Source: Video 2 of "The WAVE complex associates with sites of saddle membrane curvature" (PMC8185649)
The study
The authors use super-resolution microscopy to ask how the WAVE complex, which promotes actin assembly through the Arp2/3 complex, is spatially organised at the plasma membrane of motile cells, and how this relates to the building of sheet-like protrusions (lamellipodia).

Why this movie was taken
It tests whether the organisation of the WAVE complex depends on actin filaments, and compares two image resolutions. A human neutrophil-like cell (differentiated HL60, dHL60) on fibronectin-coated glass expresses Hem1-EGFP, a fluorescent subunit of the WAVE complex (white). It is kept in chemoattractant (10 nM fMLP) throughout; latrunculin A (5 µM), which depletes actin filaments, is added at 30 s. Both panels show the same cell near the coverslip: left, TIRF-SIM (about twofold better resolution); right, "~TIRF", a conventional-resolution image made by summing the nine raw images behind each TIRF-SIM frame. One frame every 4 s; the printed clock (min:s) runs from 00:00 to 04:12. Scale bar 5 µm.

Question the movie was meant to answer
Does the distribution of the WAVE complex change after actin filaments are depleted, and if so how, and what does each resolution show?

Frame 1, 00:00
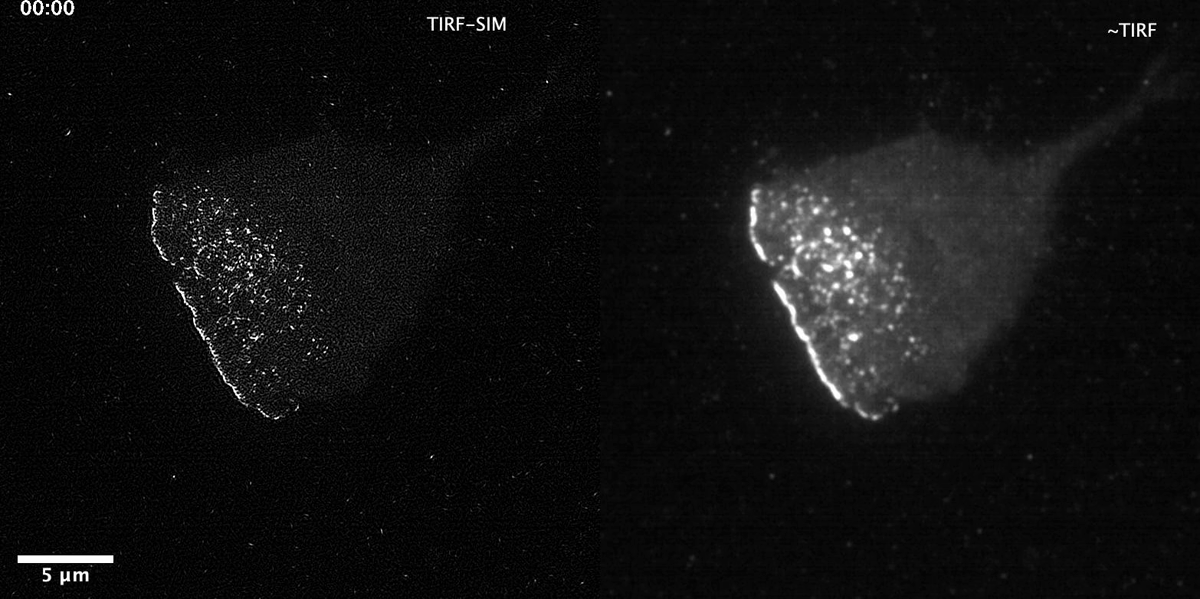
This neutrophil-like cell is polarised, with the WAVE complex concentrated at its front, as expected of a cell building a lamellipodium. In such cells, fMLP receptors signal through G proteins to Rac, and Rac-GTP with acidic phospholipids such as PIP3 recruits and activates WAVE at the membrane. WAVE then switches on Arp2/3, which nucleates branched actin that pushes the membrane forward. Earlier work in neutrophils suggests that this actin also strips WAVE off the membrane, so the complex turns over rapidly and nucleation stays at the advancing edge.

Here Hem1-EGFP forms a narrow, nearly continuous band along the leading edge, broken by one notch, where WAVE is sparse. Behind it, the ventral membrane of the front half carries many puncta and a few short arcs, while the rear and the trailing tail show only a dim, diffuse signal, probably mostly cytosolic complex. TIRF-SIM resolves the band into a thinner, beaded line and the puncta into finer structures that conventional resolution merges into blobs.

Latrunculin has not yet been added, so this is the baseline with actin intact. Sequestering actin monomers will test whether filaments are needed to place, shape or remove WAVE. A single frame cannot show whether the edge is advancing.

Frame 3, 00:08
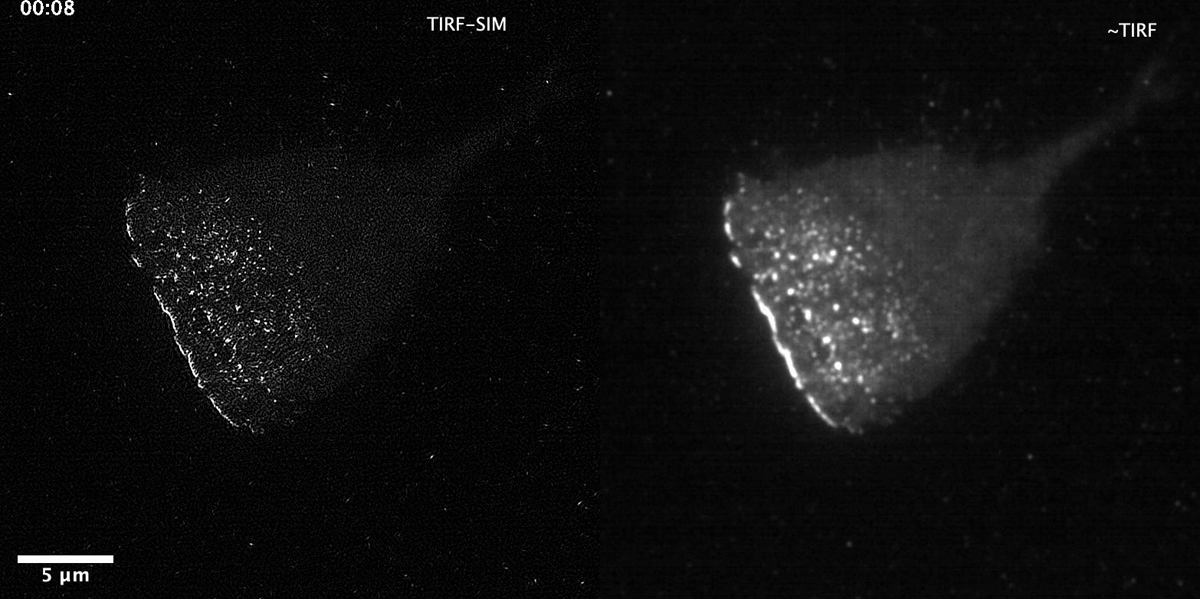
The cell is crawling, with WAVE riding on the advancing membrane: the front moved forward by just over 1 µm in 8 s (roughly 0.15 µm/s), and Hem1 stayed as a narrow line at its edge. This answers what the first frame could not. Since known WAVE complexes dwell at the membrane for only seconds, the line is probably kept up by continual recruitment and removal, with Arp2/3-built actin pushing from behind.

The line is also being remodelled. The upper stretch, continuous at 4 s, has broken into shorter, dimmer pieces, and WAVE has faded from the curved lower corner, while the long middle stretch stays strong. The notch moves forward with the edge, so that stretch still advances with little WAVE, perhaps carried by its neighbours.

The ventral puncta form a largely new pattern in each frame, now reaching further toward the lower corner, which suggests turnover or movement within 4 s. Actin is still intact, so this is the baseline dynamics.

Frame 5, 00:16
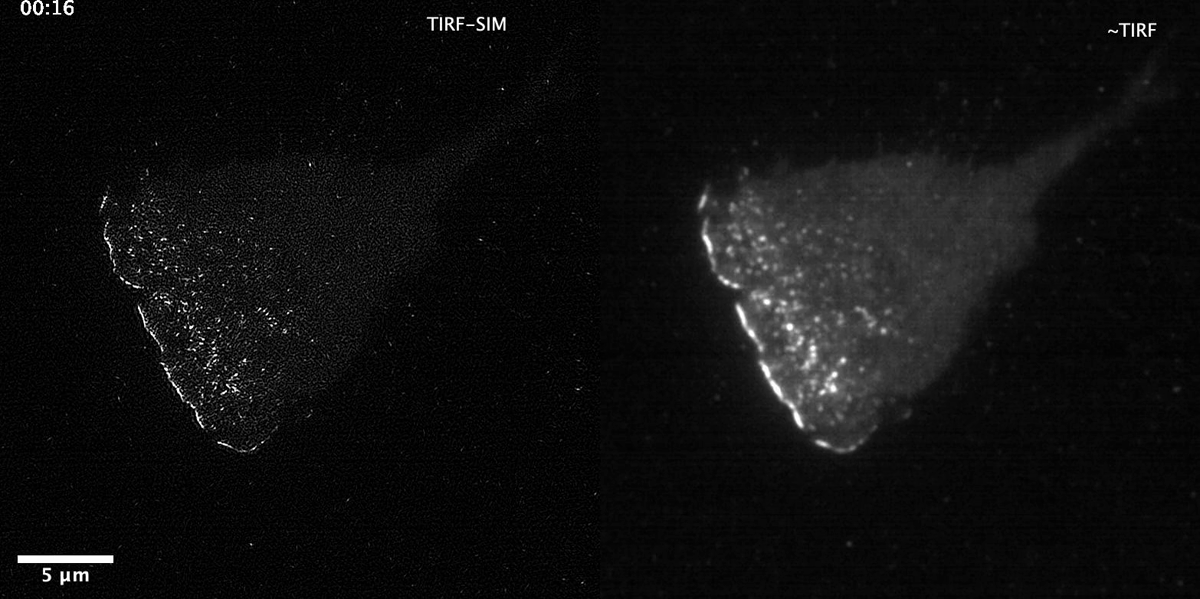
The cell keeps extending its lamellipodium at about the same speed (roughly 1.1 µm in 8 s), while WAVE is redistributed along the front. The lower corner regained Hem1, first as fine dots and then as a curved line wrapping around the tip, and it pushed outward. The loss noted earlier was therefore temporary, and the corner has been recruited back into the protruding front. The strong middle stretch meanwhile split into shorter segments.

The upper edge now bulges ahead of the notch, and its WAVE line curls into the cleft. This refines my earlier reading: the notch shifts sideways along the front and lags as its neighbours advance, as expected if WAVE-poor membrane gets less Arp2/3-driven push. Adhesion or membrane tension could also hold it back.

The ventral puncta have thinned in the upper half and cleared from much of the area farther back, so the WAVE-rich zone follows the edge. Local loss and new recruitment would explain this, though 4 s sampling cannot exclude movement. Latrunculin is still absent.

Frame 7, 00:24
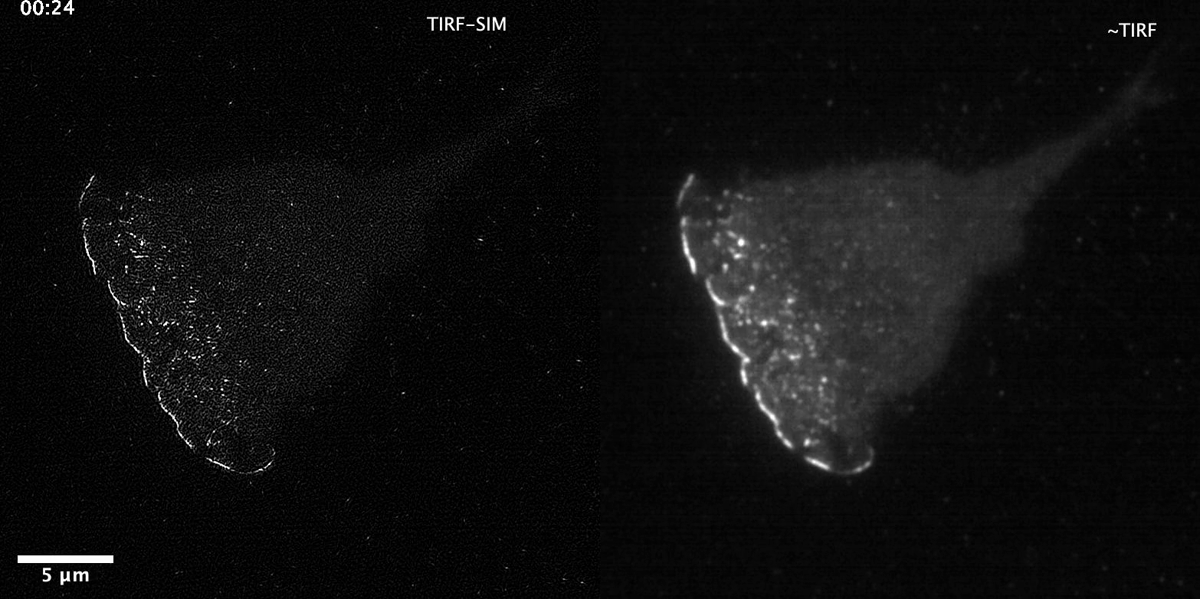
The cell is still advancing its front at about 0.14 µm/s, but the lamellipodium has become scalloped: short arcs of WAVE bulge forward, separated by small clefts. The old notch has largely filled in, with Hem1 now running almost continuously through it. A second cleft opened in the middle stretch by 20 s and had shrunk to a kink by 24 s, while a new gap appeared in the upper front. WAVE-poor sites are therefore transient, which argues against one fixed adhesion holding the edge back. Local recruitment outpaced by actin-dependent removal, then recovery, would produce this, though membrane buckling between competing protrusions is also possible.

At the lower corner, WAVE now forms a hook around the rounded tip, which pushed out about 1 µm, and few puncta lie behind it. Elsewhere, the bright ventral clusters seen at 20 s were gone 4 s later, and the punctate zone is narrower, still trailing the edge. Latrunculin arrives at 30 s, so this motile, constantly rearranged front is the state to compare against.

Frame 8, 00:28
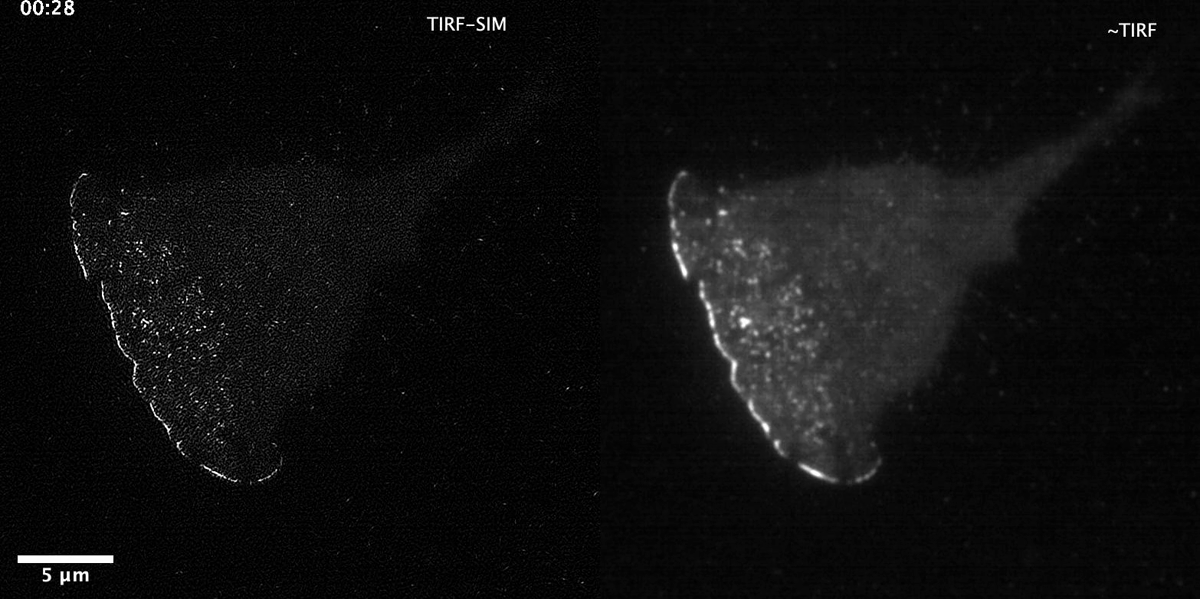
In the last frame before latrunculin, the cell is still crawling on intact actin: the front advanced by about 0.5 µm in 4 s, at its earlier speed, with WAVE still confined to its edge. The scallops are smoothing. The arc that curled back below the upper stretch has straightened into a beaded line, and the gap near the upper corner has refilled with dimmer Hem1 that now wraps around it, as it does at the lower tip. Renewed WAVE recruitment, with Arp2/3 pushing the lagging membrane forward, probably explains both.

The kink in the middle, the break below the upper stretch and the gap near the lower tip all persist and move with the edge. This tempers my description of WAVE-poor sites as transient: some last at least several seconds, though still not fixed to the substrate.

Ventral puncta were again largely replaced: the bright upper clusters dispersed, and a new one appeared farther down, within a patch of fine puncta behind the edge.

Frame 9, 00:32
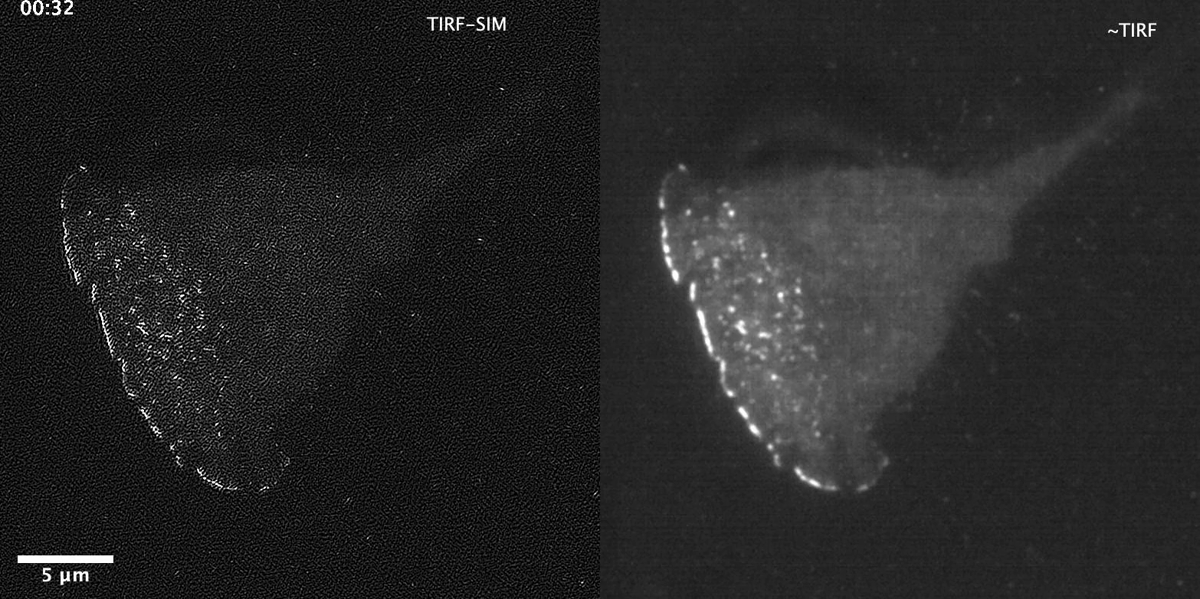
The cell has had latrunculin for about 2 s and still behaves like a migrating cell: its front moved forward roughly another 0.4-0.5 µm, and WAVE stayed at the membrane edge. Latrunculin A sequesters actin monomers, so it must first enter the cell, and existing filaments then disappear through their own turnover. Part of this advance also predates the drug, so the frame says little yet about whether WAVE needs filaments.

The front's WAVE line is more broken, with separate short segments on either side of the middle kink and a wider gap near the lower tip. Ventral puncta again form a largely new pattern, with brighter, more isolated spots in the middle and fewer toward the lower tip. This could be an early drug effect, but similar fragmentation occurred at 16 s with actin intact, so I would not assign it to latrunculin. The diffuse rise in signal extends outside the cell, so it does not show Hem1 redistribution.

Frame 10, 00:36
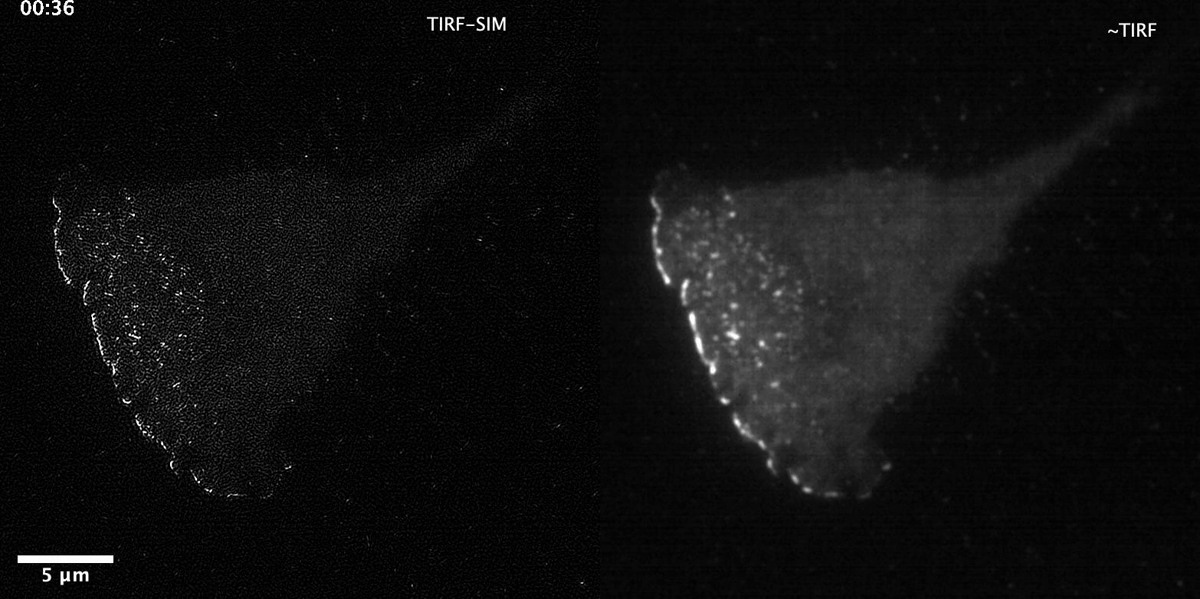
About 6 s into latrunculin, the cell still protrudes: most of the front advanced another 0.4-0.5 µm in 4 s with WAVE on its edge, and the lower tip moved less. Enough filaments, or enough polymerisable monomer, probably remain to push the membrane.

The WAVE line is weakening at its ends, however. Hem1 has faded from the upper corner, leaving dim spots around it, and the line around the lower tip is thinner and fainter. The middle persists as short segments, with Hem1 curling inward at the kink. Corners lost and regained WAVE before the drug, so this is not yet a clear latrunculin effect. The general dimming includes the area outside the cell, so it is not evidence of WAVE loss.

Several ventral puncta, including two near the upper side and some in the middle, have near-matches in the previous frame, unlike the earlier wholesale replacement. Slower actin-dependent removal could explain this, but one interval cannot exclude chance matches or new recruitment nearby.

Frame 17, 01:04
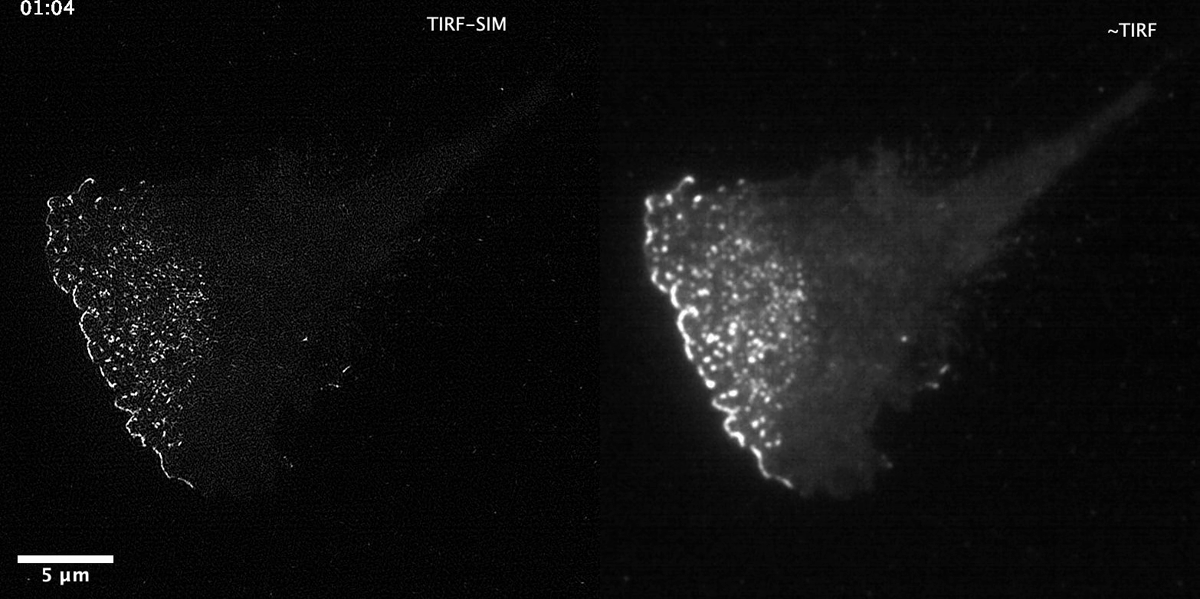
The cell stops about 14 s after latrunculin, and WAVE turnover slows at the same time. The front gained only about 0.4 µm more, nearly all by 00:44, as expected once the drug starves polymerisation, and the rear stopped being drawn in between 00:40 and 00:48. From 00:44, about 60% of the brighter ventral puncta are still in place 4 s later, against roughly a quarter before the drug. This strengthens the slower-removal idea: with less actin stripping WAVE off, its assemblies last longer.

Persistence came before accumulation. WAVE at the edge and in the puncta first faded, to about 70% of its 00:28 level by 00:44, perhaps because recruitment gains from protrusion. From about 00:52 the puncta grew brighter and denser, passing their level just before the drug by 01:04. The cell-body haze dropped by only about a tenth, so recruitment from the cytosol is likely but weakly supported.

The front line now curls inward in hooks and loops, and one near the lower front persists from 00:44. Polarity survives, since puncta stay in the front half, but the lower tip lost its line, the upper corner regained an arc, and a small cluster appeared on the trailing side. The upper and trailing margins turned ragged and spread outward by roughly 0.7 µm, probably as the cortex weakened. TIRF-SIM resolves a few of the brightest spots as small rings. Residual filaments may remain.

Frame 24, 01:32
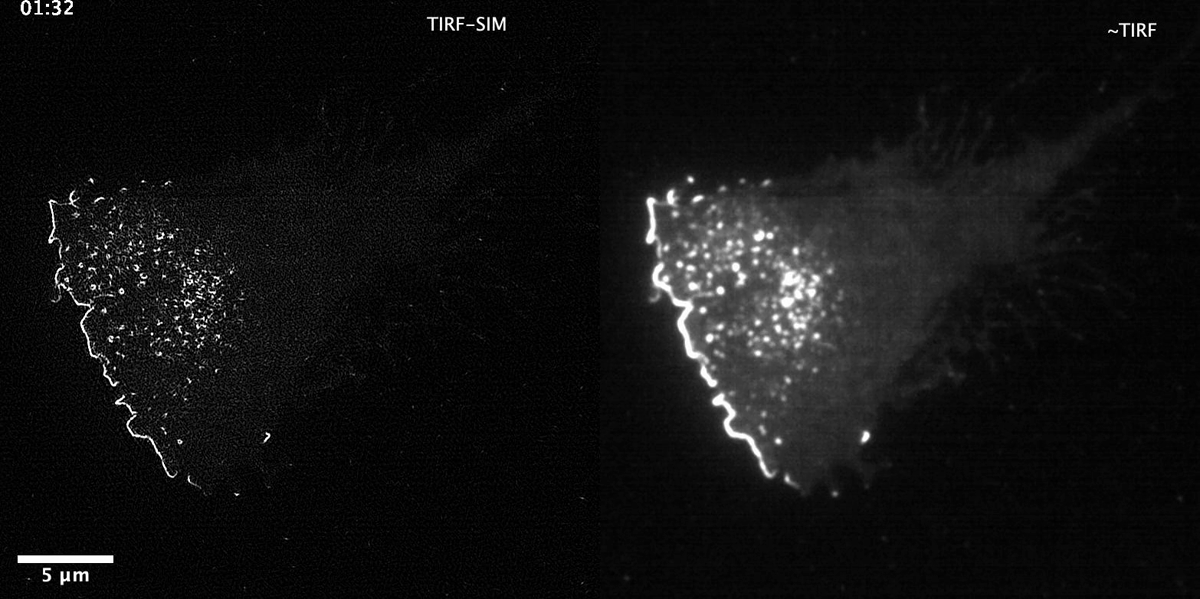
WAVE is now accumulating on membrane that no longer advances: the front has barely moved in 28 s, while by about 01:12 its Hem1 segments had brightened and fused into longer, smoother stretches. The line clearly outlasts protrusion, though residual filaments may remain.

The ventral puncta multiply until about 01:16, then thin out, clear from the lower front, and gather in a bright patch farther back. One near the lower tip holds its place from 01:20 to 01:32, supporting longer-lived assemblies, probably because little actin remains to strip WAVE off. Merging, or competition for a limited Hem1 pool, could explain the coarsening.

In TIRF-SIM, several puncta are now clear small rings, roughly 0.3 µm across, which conventional resolution shows as filled spots. WAVE may be assembling around curved membrane necks, but membrane shape is not labelled.

The tail has dimmed and narrowed, but the rear body spreads back over ground it had vacated, reversing its earlier retraction. Fine branched processes become visible along the upper and trailing margins, probably retraction fibres left by the crawling cell. A weakening cortex could allow this spread. A bright WAVE cluster appears at the lower trailing margin by 01:28, so confinement to the front is imperfect.

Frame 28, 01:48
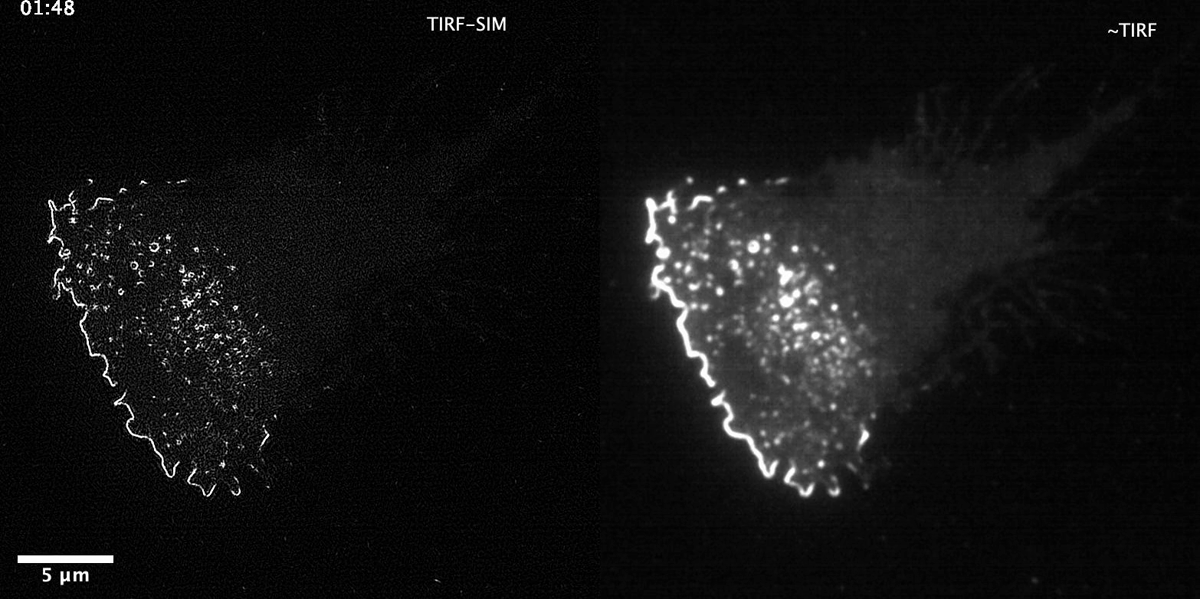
WAVE is now held on a nearly stationary membrane while recruitment still spreads to new areas. The front line keeps almost every bend for 16 s, and several bright ventral puncta can be followed throughout, unlike the near-complete replacement every 4 s before the drug. This strengthens the case for slower removal once actin is depleted.

The punctate zone is not frozen: from 01:40 fine puncta appear progressively toward the lower and trailing side, reaching the lower front by 01:48, while the upper front thins. My earlier coarsening and clearing were therefore not one-way. Upstream signals such as active Rac or PIP3 may still be spreading, with removal continuing in places.

At the lower tip, WAVE dots extend into arcs lining the scalloped membrane, so recruitment does not require sustained advance there.

Neighbouring spots in the upper front give way to a ring roughly 0.5 µm across by 01:44, by fusion or growth. Its hollow centre shows even at conventional resolution, whereas smaller rings need TIRF-SIM.

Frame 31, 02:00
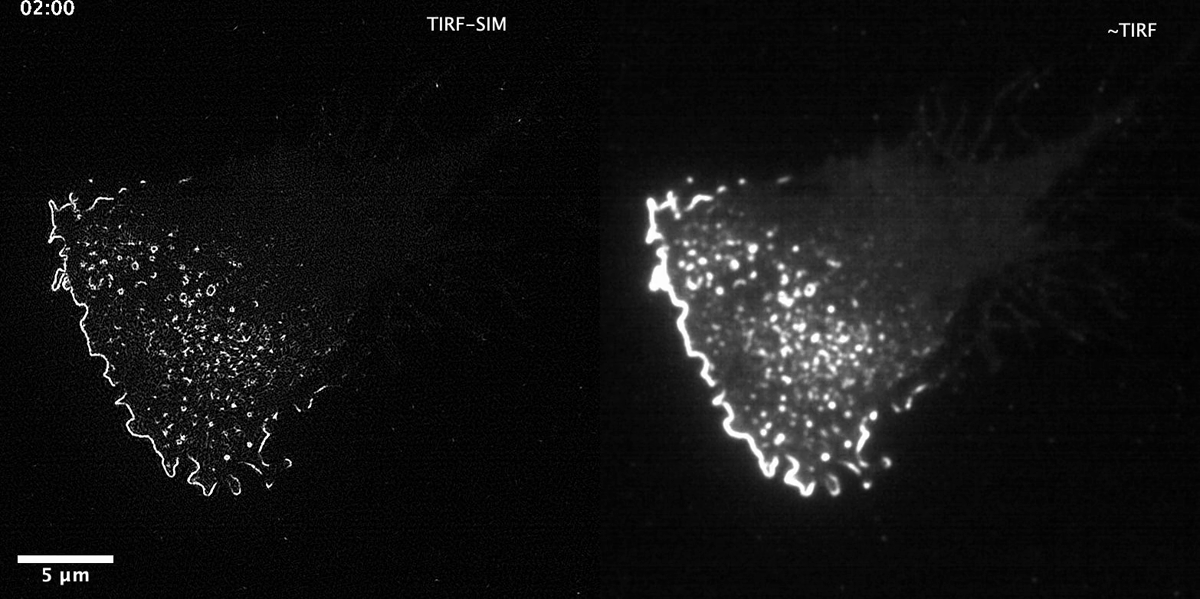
WAVE recruitment is still spreading across the ventral membrane while the front stays put, so growth of the WAVE zone has separated from protrusion. Hem1 puncta fill in progressively from the central patch toward the lower and trailing side, and the sparse lower front becomes densely dotted by 01:56. WAVE also appears on the lower trailing margin, as dots at 01:52 that become short arcs by 02:00. Upstream activation is probably still spreading with little actin-driven removal, although the tail stays WAVE-poor, so polarity is weakened rather than lost. The cell-body haze, nearly level since 01:04, drops by about a fifth within these 12 s. Such a step fits draw-down of the cytosolic pool better than steady bleaching, although lost contact could add to it.

Rings are more numerous but not all permanent. The large upper ring shrinks to a small spot, while a compact spot in the central cluster opens by 01:56 into a ring about 0.5 µm across that is still there at 02:00. Neither change shows fusion, so growth or reshaping of single assemblies, perhaps along with the underlying membrane, is now a stronger explanation. TIRF-SIM resolves many smaller rings and arcs that conventional resolution still shows as spots.

